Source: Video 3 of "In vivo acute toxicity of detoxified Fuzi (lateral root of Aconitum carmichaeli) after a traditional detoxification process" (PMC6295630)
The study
Fuzi, the lateral root of Aconitum carmichaeli, contains aconitines, which act on voltage-dependent sodium channels of heart muscle, nerves and muscles. Long boiling in water is the traditional way to detoxify it. The authors test extracts boiled for different times in mice and zebrafish larvae, and analyse their chemistry.

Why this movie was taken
It is part of the microscope examination of target organs in living larvae. Wild-type AB larvae were put at 2 days post-fertilization in water containing FZ-120, the extract of Fuzi boiled for 120 min, for 3 days. This larva is from the 896 µg/ml group, the highest of the four doses used for organ observation. Companion videos show an untreated larva and one given 865 µg/ml. Single panel, with no fluorescent marker described and no labels, clock or scale bar in the frames provided. Frame interval and magnification are not given.

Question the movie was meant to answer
How does the heart beat in a living larva after exposure to this extract at this dose?

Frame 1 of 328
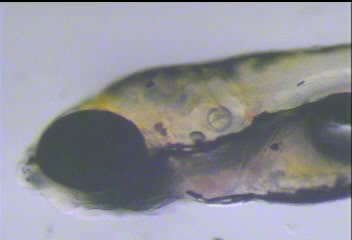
This is a zebrafish larva of about 5 days, whose two-chambered heart lies under the throat, just behind the eye. Normally pacemaker cells at the venous inflow fire first. The impulse spreads through the atrium, pauses at the atrioventricular canal, then crosses the ventricle, so the chambers contract in turn and push blood to the gills and body. Sodium channels carry the fast upstroke in working heart muscle. From other work, aconitine holds these channels open, which overloads cells with sodium and then calcium and can cause extra beats, conduction failure or arrest. Long boiling hydrolyses aconitine to far less toxic products, so the movie asks whether enough activity remains at this high dose to disturb the rhythm.

The larva seems to have kept its gross anatomy: the eye is densely pigmented, the ear holds two otoliths, the swim bladder looks inflated and little yolk remains. Haemoglobin-tinted blood marks the heart region, so red cells are present there, and the ventral body wall does not balloon as it would with marked pericardial oedema. Chamber borders are hard to separate in this unlabelled transmitted-light view, and one frame cannot show whether the heart is beating, how fast, or whether the chambers are coordinated.

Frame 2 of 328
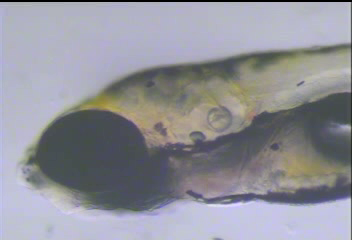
The heart is probably beating: blood shifts within it while the rest of the larva stays still. The blood-rich patch just above the ventral body wall, where the ventricle should lie, pales and loses its dense core. A faint blood tint spreads in the tissue above and behind it, toward the expected atrium. The eye, otoliths and ventral pigment cells hold their positions, so a twitch of the body does not explain the change.

The simplest reading is ventricular systole: calcium released into the muscle cells shortens the wall and drives red cells toward the gills, while the relaxed atrium refills from the veins. That opposite filling would suggest the chambers still alternate, but their borders remain blurred, and a wall moving through the light path could also alter the tint. One step cannot show rate, regularity or atrioventricular conduction; the refilling must be seen to repeat.

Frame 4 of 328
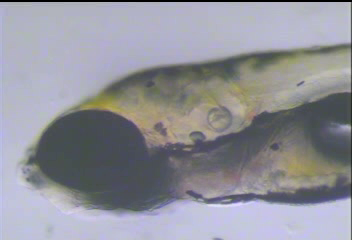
The heart is still moving blood, and the atrium is probably filling while the ventricle stays emptied. By frame 3 the diffuse blood tint behind the ventricular region has gathered into a small, dense red spot at that region's rear edge, just behind where the atrioventricular canal should lie, and the spot is still there at frame 4. The area just above the ventral wall stays pale, so the ventricle has not yet refilled. The eye, otoliths and ventral pigment cells keep their places, which again points to the heart rather than a body twitch.

Red cells entering a relaxed atrium from the veins would fit this best, because the spot persists and no blood has yet appeared in the ventricle. An atrium just starting to squeeze, its load bunched against the valve, could look similar. The change supports the earlier idea that the two regions fill at different times. It does not yet show conduction to the ventricle: the next test is whether the spot disperses as the ventricle darkens. A complete beat has not been seen, so rhythm and any effect of the extract remain open.

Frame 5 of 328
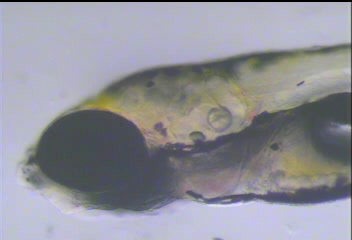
The ventricle is refilling, and the atrium has probably just emptied into it. The dense red spot at the rear edge of the heart region has gone, while a broad blood tint has returned just above the ventral body wall, in the ventricular area that was pale one frame ago. This is the result the last note was looking for. Atrial contraction would raise pressure behind the atrioventricular valve and push red cells into a relaxed ventricle, whose muscle has cleared its calcium.

With the earlier paling, the ventricle has now gone from full to empty to full, so the heart is pumping and the chambers seem to alternate. That argues against arrest at this moment. Filling does not prove that the impulse has crossed to the ventricle; its next emptying would support that. One cycle says nothing about regularity, and without a frame interval the rate is unknown.

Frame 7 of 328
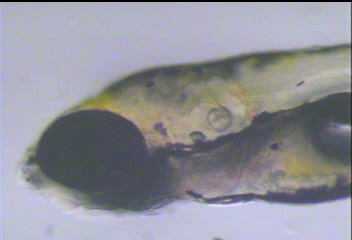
The ventricle is probably contracting again, so the impulse appears to have crossed the atrioventricular canal after this filling. The blood tint just above the ventral body wall, broad at the last note, shrinks and then fades by frame 7, while the eye, otoliths and pigment cells stay put. A faint pink tint lingers or gathers at the rear of the heart region, which would fit an atrium refilling as its muscle relaxes, though it is too weak to outline a chamber.

This is the emptying the last note was waiting for. The ventricle has paled, refilled and paled again, which supports repeated pumping with filling followed by ejection. If late sodium current persists in these cells, it has not stopped this beat from reaching the ventricle. The two palings are roughly four or five frames apart, too coarsely sampled to judge regularity, and a slight conduction delay or weaker contraction could go unseen.

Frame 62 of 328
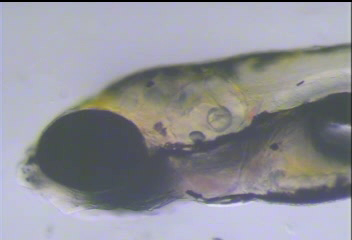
The heart is still pumping, and blood passes between its regions in the same order at every beat since the start. In the latest cycle the ventricular area is tinted with blood at frame 56 and is fading by 57. It is pale as red cells collect at the rear by frames 59 and 60, then darkens again at frame 61 as the rear patch weakens. Each rear filling since frame 7 has likewise been followed by one ventricular filling, so pacemaker firing and atrioventricular conduction probably continue one to one.

Fillings recur every five to six and a half frames, with no pause and no skipped ventricular beat. One frame is a large share of a beat, and every sixth frame repeats the one before it, so a scatter of about a frame cannot be read as irregularity. Blood still colours the heart region, and the ventral wall has not bulged, which argues against rapidly developing pump failure. Sodium-channel activity from the extract could still be present without visibly breaking this sequence.

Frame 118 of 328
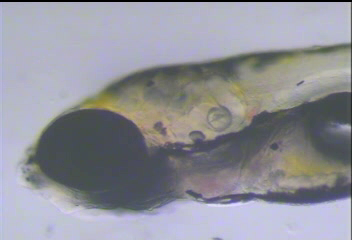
The heart keeps pumping in the same order, with no sign that conduction or contraction is failing. In the latest cycle the ventricular area above the ventral wall holds blood at frame 112 and pales by frames 114 and 115. Red cells meanwhile build into a compact patch at the rear over frames 115 to 117. That patch is gone at frame 118, when the ventricle is tinted again. Blood thus gathers over a few frames but crosses within about one, as expected if the atrium fills passively from the veins and then squeezes its load through the valve.

Every beat since frame 62 follows this pattern, with fillings five to about seven frames apart, much as before, so there is no sustained slowing and no dropped beat. Blood tint and the ventral wall match frame 62, arguing against progressive dilation or oedema. Sodium overload severe enough to block the ventricle is unlikely here, though brief changes within a beat would fall between frames.

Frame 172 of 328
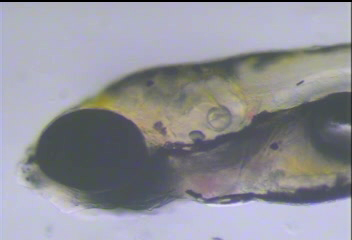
The heart has just missed a beat. After the ventricle fills at frame 153 and empties by 157, red cells collect in the atrial region by 158 and stay there, dense and unmoving, through 164. No atrial emptying and no ventricular ejection occur in that time. The patch leaves at 165 and the ventricle fills at once, twelve frames after the last filling, about twice the usual five to six. A milder delay came at frames 122 to 124, when the full atrium held its load and the fillings were eight frames apart.

Because the atrium stays full, the failure probably lies upstream of the atrioventricular canal: the pacemaker did not fire, or its impulse did not reach atrial muscle. In atrioventricular block the atrium would have gone on emptying. The relaxed ventricle slowly gains tint during the pause, as passive inflow would produce, and then shows its strongest filling so far. The next cycles run in order, with fillings at 172 after a slightly long interval, so the pacemaker has recovered. Residual sodium-channel activity could disturb it, but a burst of vagal slowing could do the same. Vagal control of heart rate is first seen in zebrafish at about 5 days (PMC13200724).

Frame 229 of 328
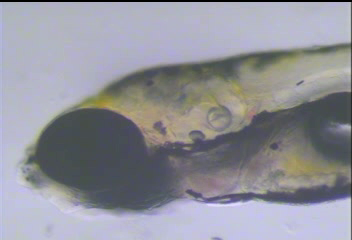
The heart has settled back into steady beating after the missed beat, and no further pause interrupts this stretch. The first filling after frame 172 comes at 178, and from then on fillings recur about every five to six frames, each preceded by one atrial filling. In the latest cycle the ventricular area holds blood at frames 223 and 224 and pales at 225 and 226 as a patch of red cells appears at the rear. By 228 and 229 the tint is back above the ventral wall. The ventricular tint was unusually strong in the first fillings after the pause and is now back in its ordinary range, so the extra filling was brief. The unchanged ventral wall shows no growing congestion.

This recovery suits an intermittent fault in firing or exit from the pacemaker, not a lasting loss of excitability in the muscle. The larva had already spent three days in the extract, so the movie samples an established state rather than the onset of an effect. The head and trunk stay still, but possible anaesthesia or mounting means this cannot rule out sodium-channel effects on nerve or body muscle.

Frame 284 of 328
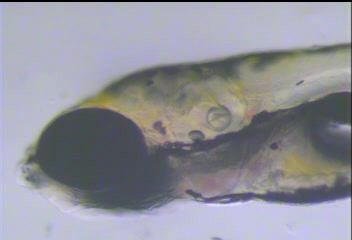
The heart hesitates once more in this stretch, then goes on pumping in order. After the ventricle fills at frame 261, the atrial region loads by 264 and holds a dense patch through 267 before emptying at 268, seven frames after the last filling. The delay is about a third longer than the usual beat, far less than the pause before frame 165. Again the wait falls with the atrium full, so a late pacemaker impulse explains it better than failed conduction to the ventricle. The filling that follows is stronger than its neighbours, as a longer filling time would give.

The next cycles are ordinary: a rear patch at frame 278, ventricular filling at 279, paling by 282 as the rear patch returns, and filling again at 284. Every atrial emptying in this stretch is followed by one ventricular filling. The rhythm is thus irregular from time to time, while conduction and ejection still follow each atrial beat. Blood tint and the ventral wall match frame 229, so neither congestion nor swelling is developing. Ejection strength is still unmeasured, because tint reflects both blood content and wall position.

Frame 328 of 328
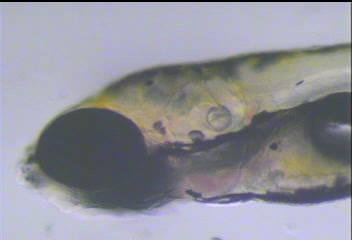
The heart is still pumping in order when the movie ends, with no further pause since frame 284. The ventricle holds blood at frames 322 and 323 and has paled by 325, while red cells gather at the rear, most densely at 326. The tint is returning above the ventral wall at 327 and is clear at 328, as the rear patch fades. Fillings in this last stretch recur about every five to six frames, so the usual rate at the end matches that at the start.

For this larva, three days in the long-boiled extract has left a heart that beats at a near-normal pace, one ventricular filling per atrial filling, but with one missed beat and two shorter delays. The untreated larva, filmed in the same format, has nearly the same usual interval and no such pause in about 50 beats. That makes an effect of the extract plausible, although one larva of each kind cannot prove it. Boiling turns aconitine into less toxic products (PMC8560236), but the movie measures neither the remaining toxin nor its uptake. Lasting arrest, sustained atrioventricular block and visible pericardial swelling are absent. The true rate and ejection strength remain unknown.

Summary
The larval heart moves blood in series: the pacemaker fires, the atrium squeezes red cells through the atrioventricular valve, and the ventricle ejects them toward the gills and body. No label marks the chambers, so haemoglobin tint is the evidence and the chamber identities are inferred. Over the whole movie, about 56 fillings of the rear, probably atrial, region are each followed by one ventricular filling, usually five to six frames apart. The rhythm breaks once. Between frames 158 and 164 the atrium stays full, neither chamber ejects, and the ventricle gains tint only slowly. At 165 the atrium empties and the ventricle shows its strongest filling of the movie, twelve frames after the previous one. Shorter delays at frames 122 to 124 and 264 to 267 also fall with the atrium full. Steady beating returns within a few beats each time, and the ventral wall does not bulge. Three days of exposure came before filming, so the movie shows an established state, not onset.

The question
The movie largely answers it: the heart beats in order, with intermittent irregularity. It shows one missed beat, near five seconds of playback, where the authors' caption places an obvious arrhythmia, and two delays about a third longer than a normal beat. A full, still atrium points to a pacemaker that did not fire or whose impulse did not leave it, not to atrioventricular block. Electrical activity is not recorded, so this remains an inference. The untreated larva shows no pause in about 50 beats and nearly the same usual interval. The companion larva at 865 µg/ml beats more slowly in file frames and has a similar pause of nearly two beats. Aconitine has caused irregular beating in other zebrafish work (PMC7327619), but nothing here measures the toxin or sodium current. Absolute rate is unknown without a frame interval, ejection strength was not measured, and one larva per condition cannot establish a dose effect.

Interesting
1. The pauses may come from the pacemaker. In other work, knocking down the pacemaker channel gene hcn4 gives zebrafish slow hearts with sinus pauses (PMC7914448), so a missed beat need not involve the ventricle. Vagal slowing is a rival, since vagal control of heart rate first appears at about 5 days (PMC13200724). I am moderately confident that the fault lies upstream of the ventricle, and not confident of its cause. Voltage imaging of the pacemaker and atrium in exposed larvae, with and without atropine, would separate these.

2. The pause separates passive from active filling. The ventricle gained about half of its final rise in tint while the full atrium stood still, and the rest within one frame when the atrium emptied. Atrial contraction therefore probably adds a large share. My confidence is low to moderate, because tint also depends on wall position. High-speed imaging of labelled heart muscle and red cells would measure it.

3. The swim bladder looks inflated. Larvae inflate it by swimming up and taking in air (PMC10281257), so nerve and muscle probably worked well enough during exposure. The lower jaw shows no rhythmic movement, but neither does that of the untreated larva, so its stillness is not evidence of an effect of the extract. I am moderately confident. Inflation frequency and touch-evoked swimming across doses would test this.

